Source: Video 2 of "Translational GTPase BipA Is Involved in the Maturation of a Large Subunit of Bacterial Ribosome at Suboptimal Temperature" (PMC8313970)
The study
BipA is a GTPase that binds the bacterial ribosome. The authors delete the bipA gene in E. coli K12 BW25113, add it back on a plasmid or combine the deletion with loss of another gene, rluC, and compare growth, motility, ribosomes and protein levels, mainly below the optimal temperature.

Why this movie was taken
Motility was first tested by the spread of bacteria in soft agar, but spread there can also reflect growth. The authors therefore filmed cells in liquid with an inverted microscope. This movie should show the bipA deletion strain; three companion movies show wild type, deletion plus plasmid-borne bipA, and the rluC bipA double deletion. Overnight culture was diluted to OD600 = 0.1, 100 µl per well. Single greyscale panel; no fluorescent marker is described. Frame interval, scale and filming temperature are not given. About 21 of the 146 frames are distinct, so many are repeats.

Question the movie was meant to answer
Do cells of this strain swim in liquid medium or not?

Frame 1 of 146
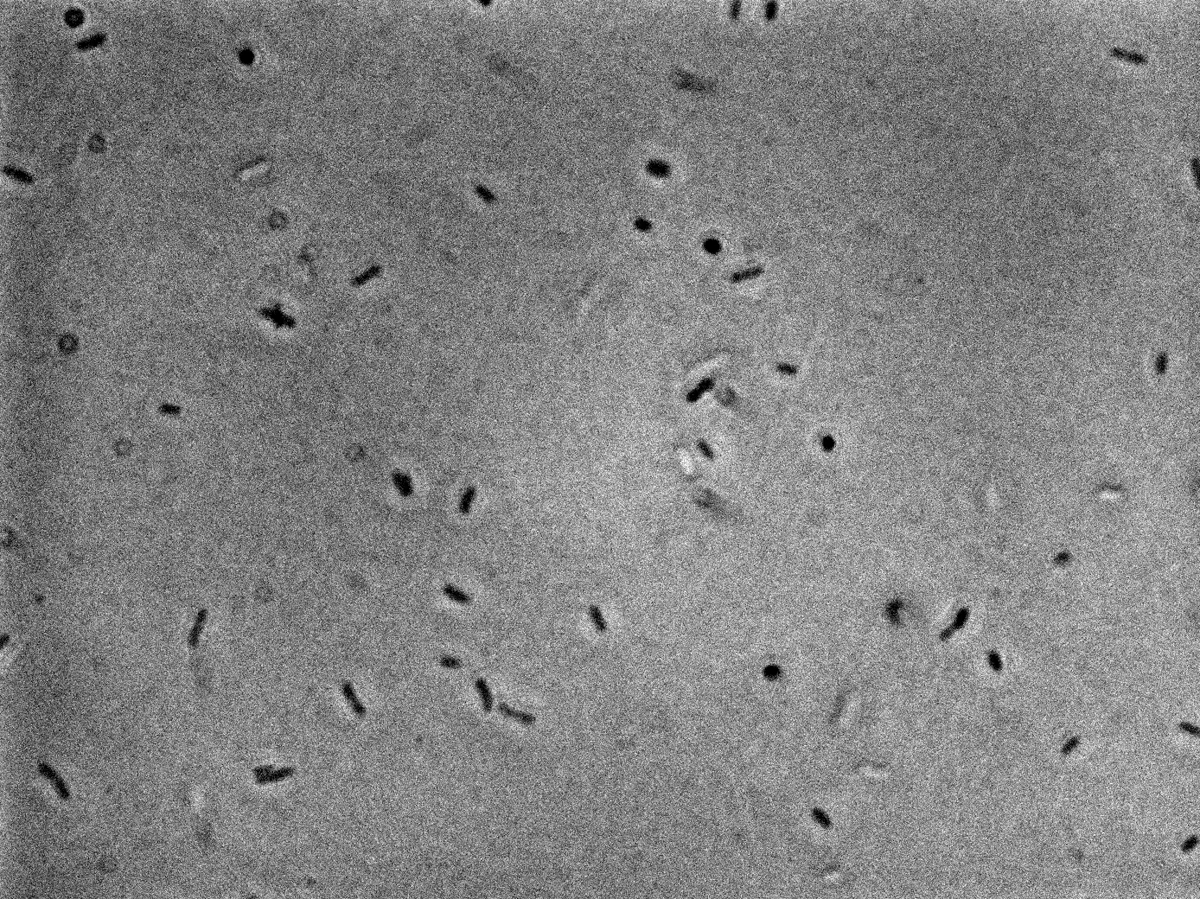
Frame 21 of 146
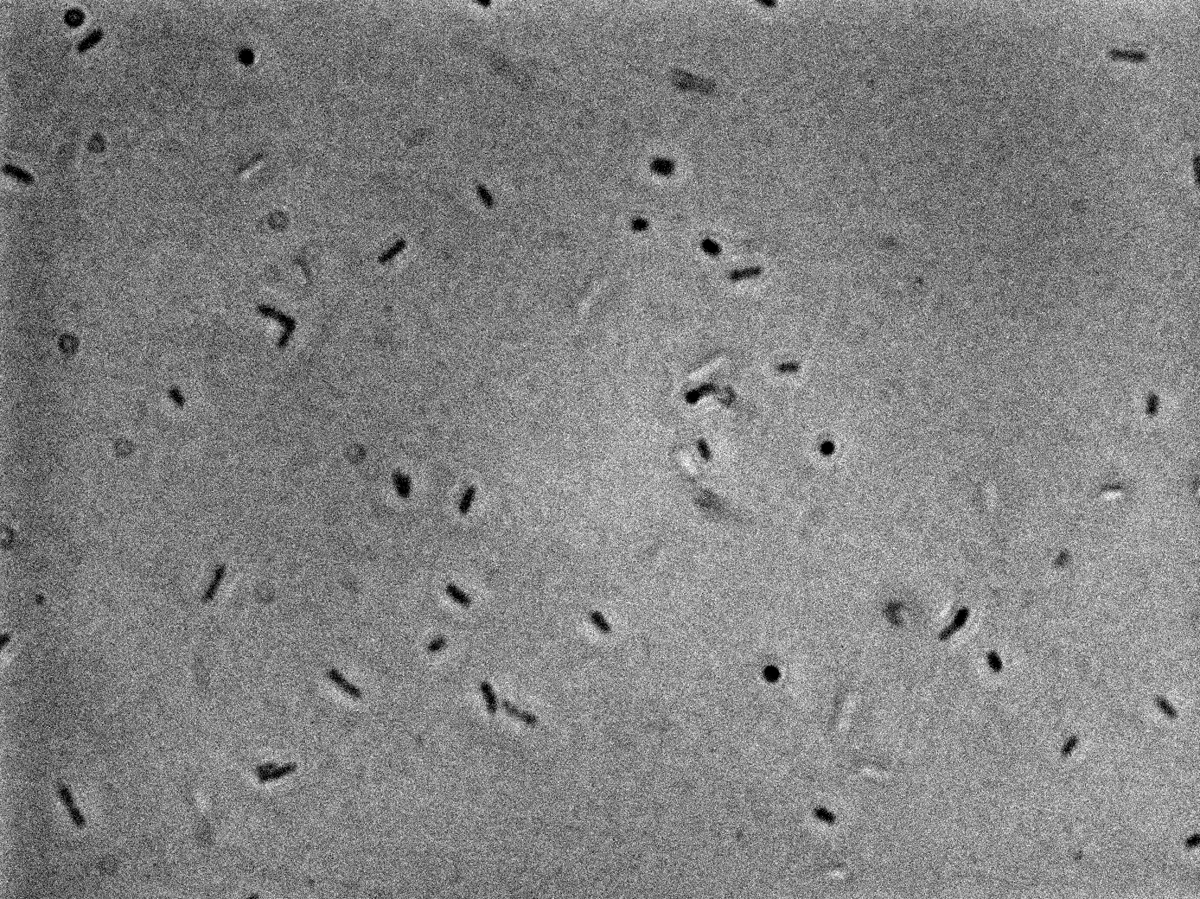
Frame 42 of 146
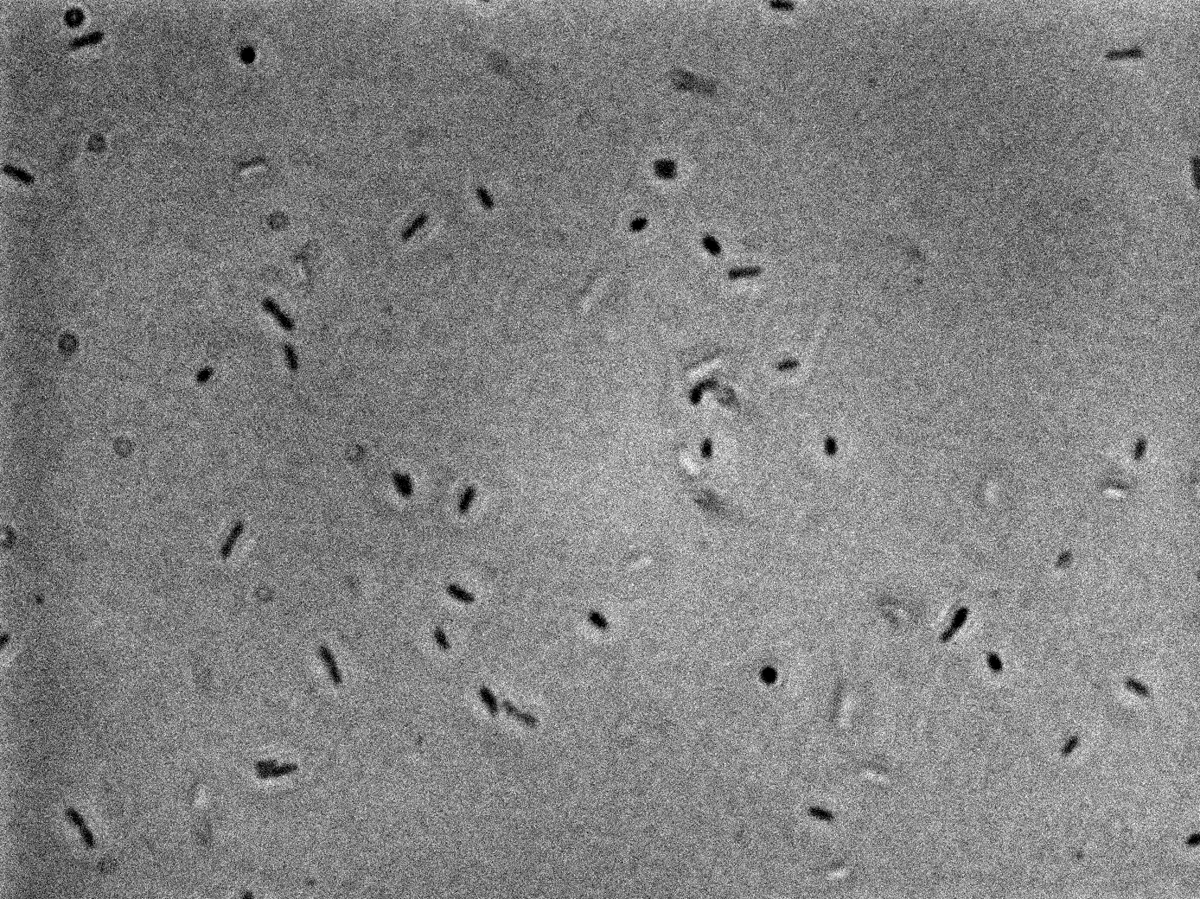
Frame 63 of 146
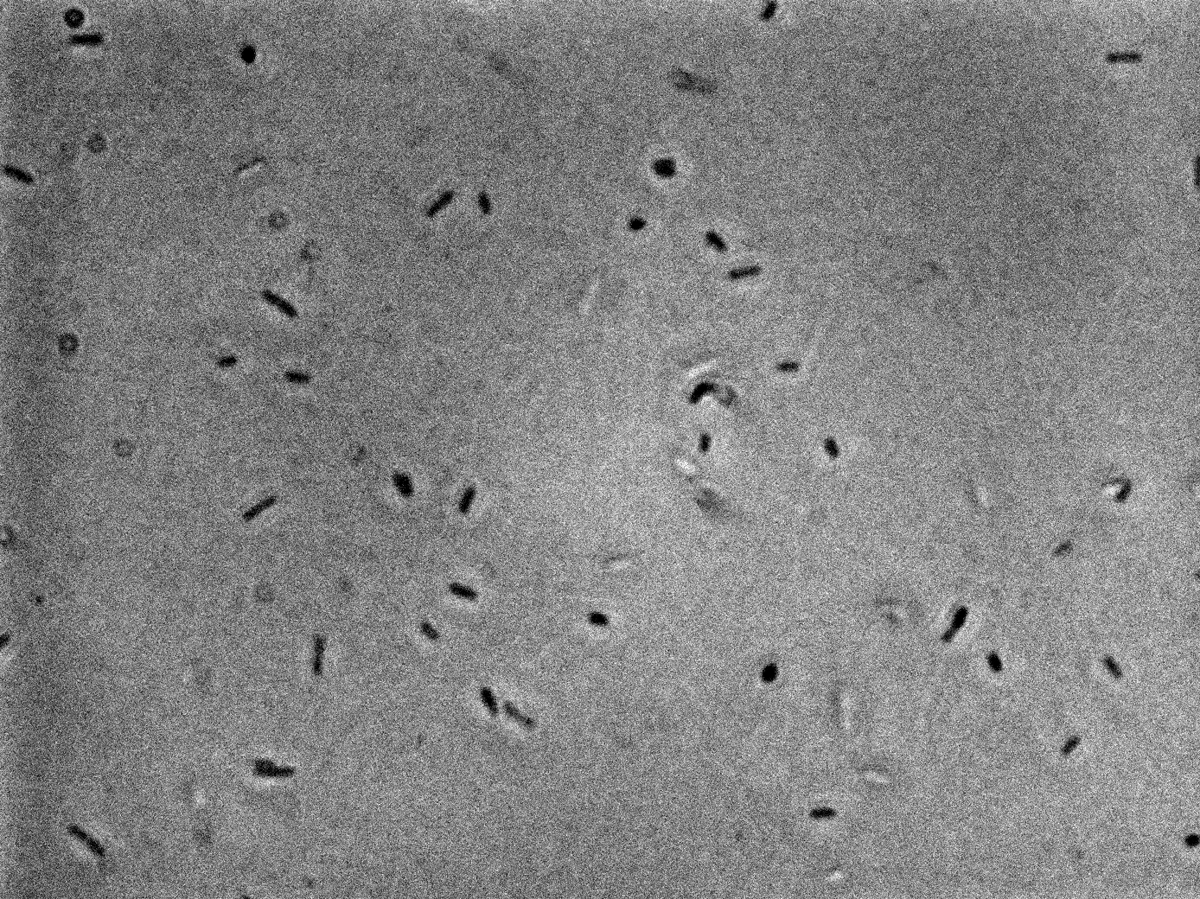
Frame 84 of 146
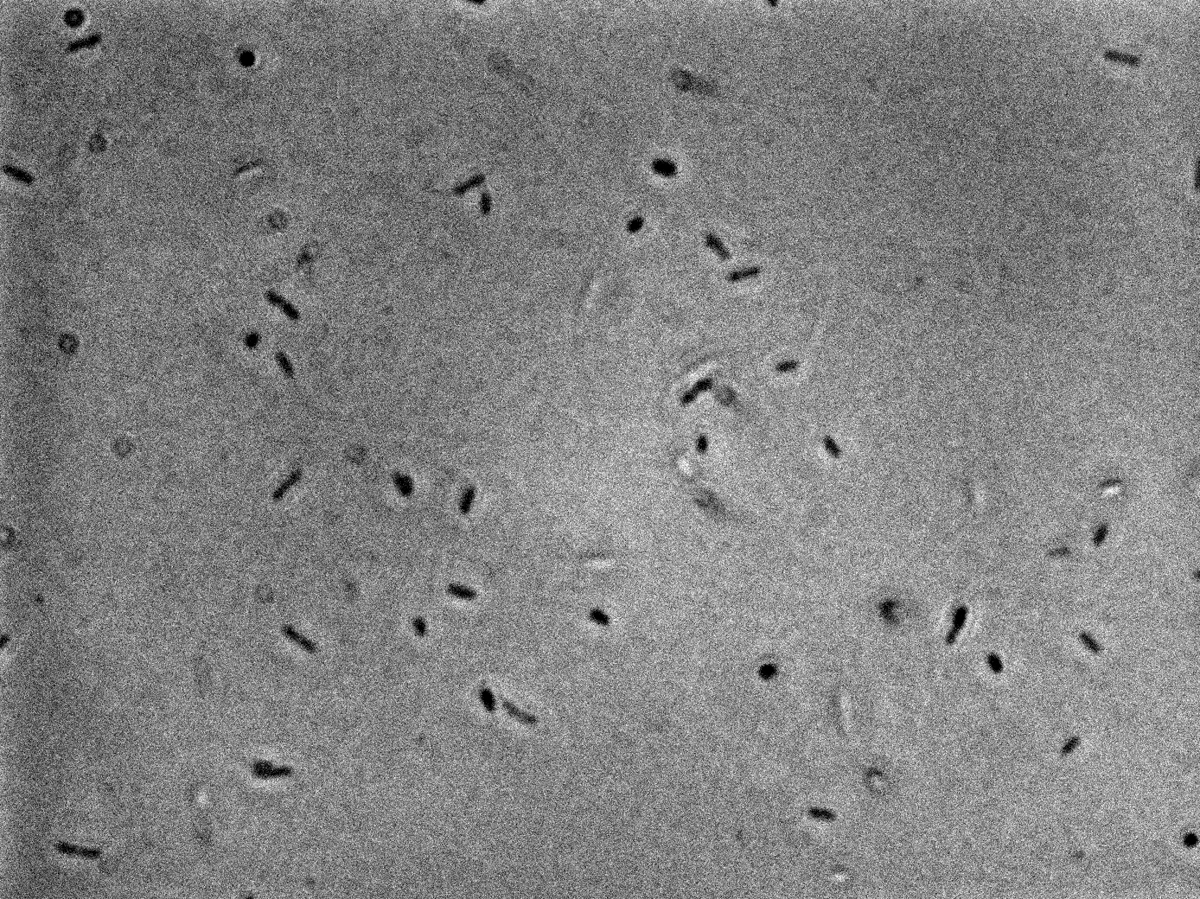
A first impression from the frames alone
Rotation of the free short cells may act as an internal clock, and would make the travellers very slow. Seen: between consecutive distinct images the loose short cells often turn by tens of degrees and jitter by a fraction of a body length, while the clear travellers advance only about 0.3-0.4 body lengths. Known: thermal rotation of a micrometre-scale rod by tens of degrees in water takes roughly a second, whereas normal E. coli runs cover several body lengths per second. Inference: if the short cells turn thermally, the images are about a second apart and the travellers move far slower than normal runs. Alternatively the short cells are turned actively and the images may be much closer in time. The earlier statement that nothing shows slower swimming compared only relative step sizes across films; it leaves absolute speed open, and weak propulsion, surface drag or drift in all strains would fit.

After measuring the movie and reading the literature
Twirling short cells do not tell the time
Three short bacteria that seem to twirl at random turn far too much for how little they jitter, so heat alone is very unlikely to be turning them and their spin cannot serve as a clock; the smoothness of other tracks argues against images a second apart, but the true swimming speed remains unknown.

What cannot be settled comes first: there are no timestamps, no scale and no paralysed-cell or bead control, so absolute speed is not measured here. The proposed thermal clock can nevertheless be tested, and it fails for the cells it was based on.

The film holds 21 distinct images. All three named short rods turn 48-54 degrees rms per image, so orientation is lost each time. This is not measurement error: 1 of 27 near-stationary short cells loses orientation to that degree, against 8 of 14 mobile short cells. Three of four long-distance travellers advance 0.34-0.40 body lengths per image, one 0.68. Two of the three twirling cells also travel, one almost directly.

Heat that turns a rod must also shake it. The ratio, which needs neither time nor scale, is about 4.4 for a free rod, and I allowed 12 near glass; the three cells give at least 49-97. Across all mobile elongated cells, 41 of 45 exceed the free-rod limit but only 23 of 45 the generous one, so I claim driven turning for the three named cells, with support from all 8 fast-turning short cells. Whether this is wobble in a run, repeated tumbling or, for the V-pair cell, a pivot is untested. Saturation of orientation loss, expected of wobble, appears in 20 of 34 travellers; 6 of 34 behave as diffusion or faster.

Heat also limits how smooth a track can be. I tested all 34 travellers against simulated jitter over 12 combinations of drag and pixel size. Images 1 s apart are rejected in 12 of 12, 0.5 s in 10 of 12, 0.233 s in 8 of 12, and 0.1 s in 3 of 12. Thus about 1 um/s is rejected under these assumptions. Speeds near 5-10 um/s are not excluded, so part of the first reader's caution stands: absolute speed is open, and weak propulsion remains possible. An earlier estimate of 20-40 um/s relied on the smoothest tracks and is withdrawn as a measurement.

Ordinary swimming would fit: E. coli average 29 um/s with bodies turning at 23 Hz, and wobble about 20 degrees in buffer. The source paper reports only that all strains swim; the passages, Methods, Figures 2 and 4 and supplement passages I read give no timing, scale or rotation. Fast-turning travellers occur in all four films, and only one very short mobile wild-type cell was counted, so nothing here points to bipA. The result is an ordinary one: a proposed clock ruled out, and a known kind of movement.

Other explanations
1. Thermal clock, about 1 s per image: 3 of 3 named cells reject the ratio at both limits, and 1 s is rejected in 12 of 12 settings. For: thermal Dr of a 1.5-2 um rod is 0.3-0.5 rad2/s, so the time scale was reasonable, and 22 of 45 unselected mobile cells are compatible with the generous near-wall ratio. About 3-5%.
2. Weak propulsion at about 3-10 um/s with images 0.1-0.5 s apart: not excluded; 0.233 s survives in 4 of 12 settings, 0.1 s in 9 of 12. Includes the 0.233 s spacing if the file plays at 30 frames/s. About 35-40%.
3. Surface-pivoting cell: unlikely for #21 and #36, which travel; possible for #45, about 10%.
4. Repeated tumbling instead of wobble: also active; cannot be separated at this sampling.
5. Drift of dead cells: neighbours go different ways and fixed marks stay; about 2%.
6. Angle error or out-of-plane thermal tilt: error alone gives P2 < 0.6 in 1 of 27 near-stationary short cells, and a check shows elongated rods in different orientations; tilt not simulated, about 4%.

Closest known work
Nearest, passages opened: PMC4938119, swimming E. coli bodies wobble about 20-22 deg in buffer. Same: active body oscillation during travel. Differs: the named cells are fully scrambled between images.
PMC12173490 (passages opened): quotes E. coli speed 29 +/- 6 um/s and body rotation 23 +/- 8 Hz, models wobble, finds rounder bodies rotate faster. Same mechanism; differs: simulation, no bipA.
PMC6126814 (passages opened): body wobble in Salmonella hook-length mutants; same phenomenon, other genus and cause.
PMC10157491, PMC7682190, PMC6962249, PMC12013901 (not opened): bipA-deletion motility phenotypes.
Left as new: nothing established; only that very short cells in these films lose orientation often.

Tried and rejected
Interval of 0.03-0.05 s as a measured cap: withdrawn; it came from the smoothest of 19 travellers chosen for smoothness, and with all 34 tested 0.05 s is merely allowed (10 of 12 settings) and 0.1 s also (9 of 12).
Saturating orientation as general proof of wobble: narrowed, 20 of 34 only, 6 of 34 against.
Hand-picked ratio test: 18 of 19 cells exceed thermal at 4.4 and 14 of 19 at 12; main #40, other1 #22, other4 #4, #6 and #33 do not at 12 (p >= 0.01), #22 at neither. Replaced by the unselected set; there other1 #22 drops out as too round, and main #34, other4 #25, #26 and #31 fit thermal even at 4.4, although several plainly travel, because their path roughness inflates Dt: the test is one-sided.
Shorter travellers losing orientation more (Spearman 0.63, 34 cells): the static control (1 of 27) argues against pure error.
Rotation sense: unbalanced only in other3 #13 (15 vs 5) and #6 (13 vs 7), unreadable under aliasing.
Stationary cells as Brownian reference: stuck, confined or out of focus.
Injected control: noise from 0.05, 0.233 and 1.0 s recovered as 0.75, 2.71, 10.87 px2 for 0.54, 2.50, 10.72.

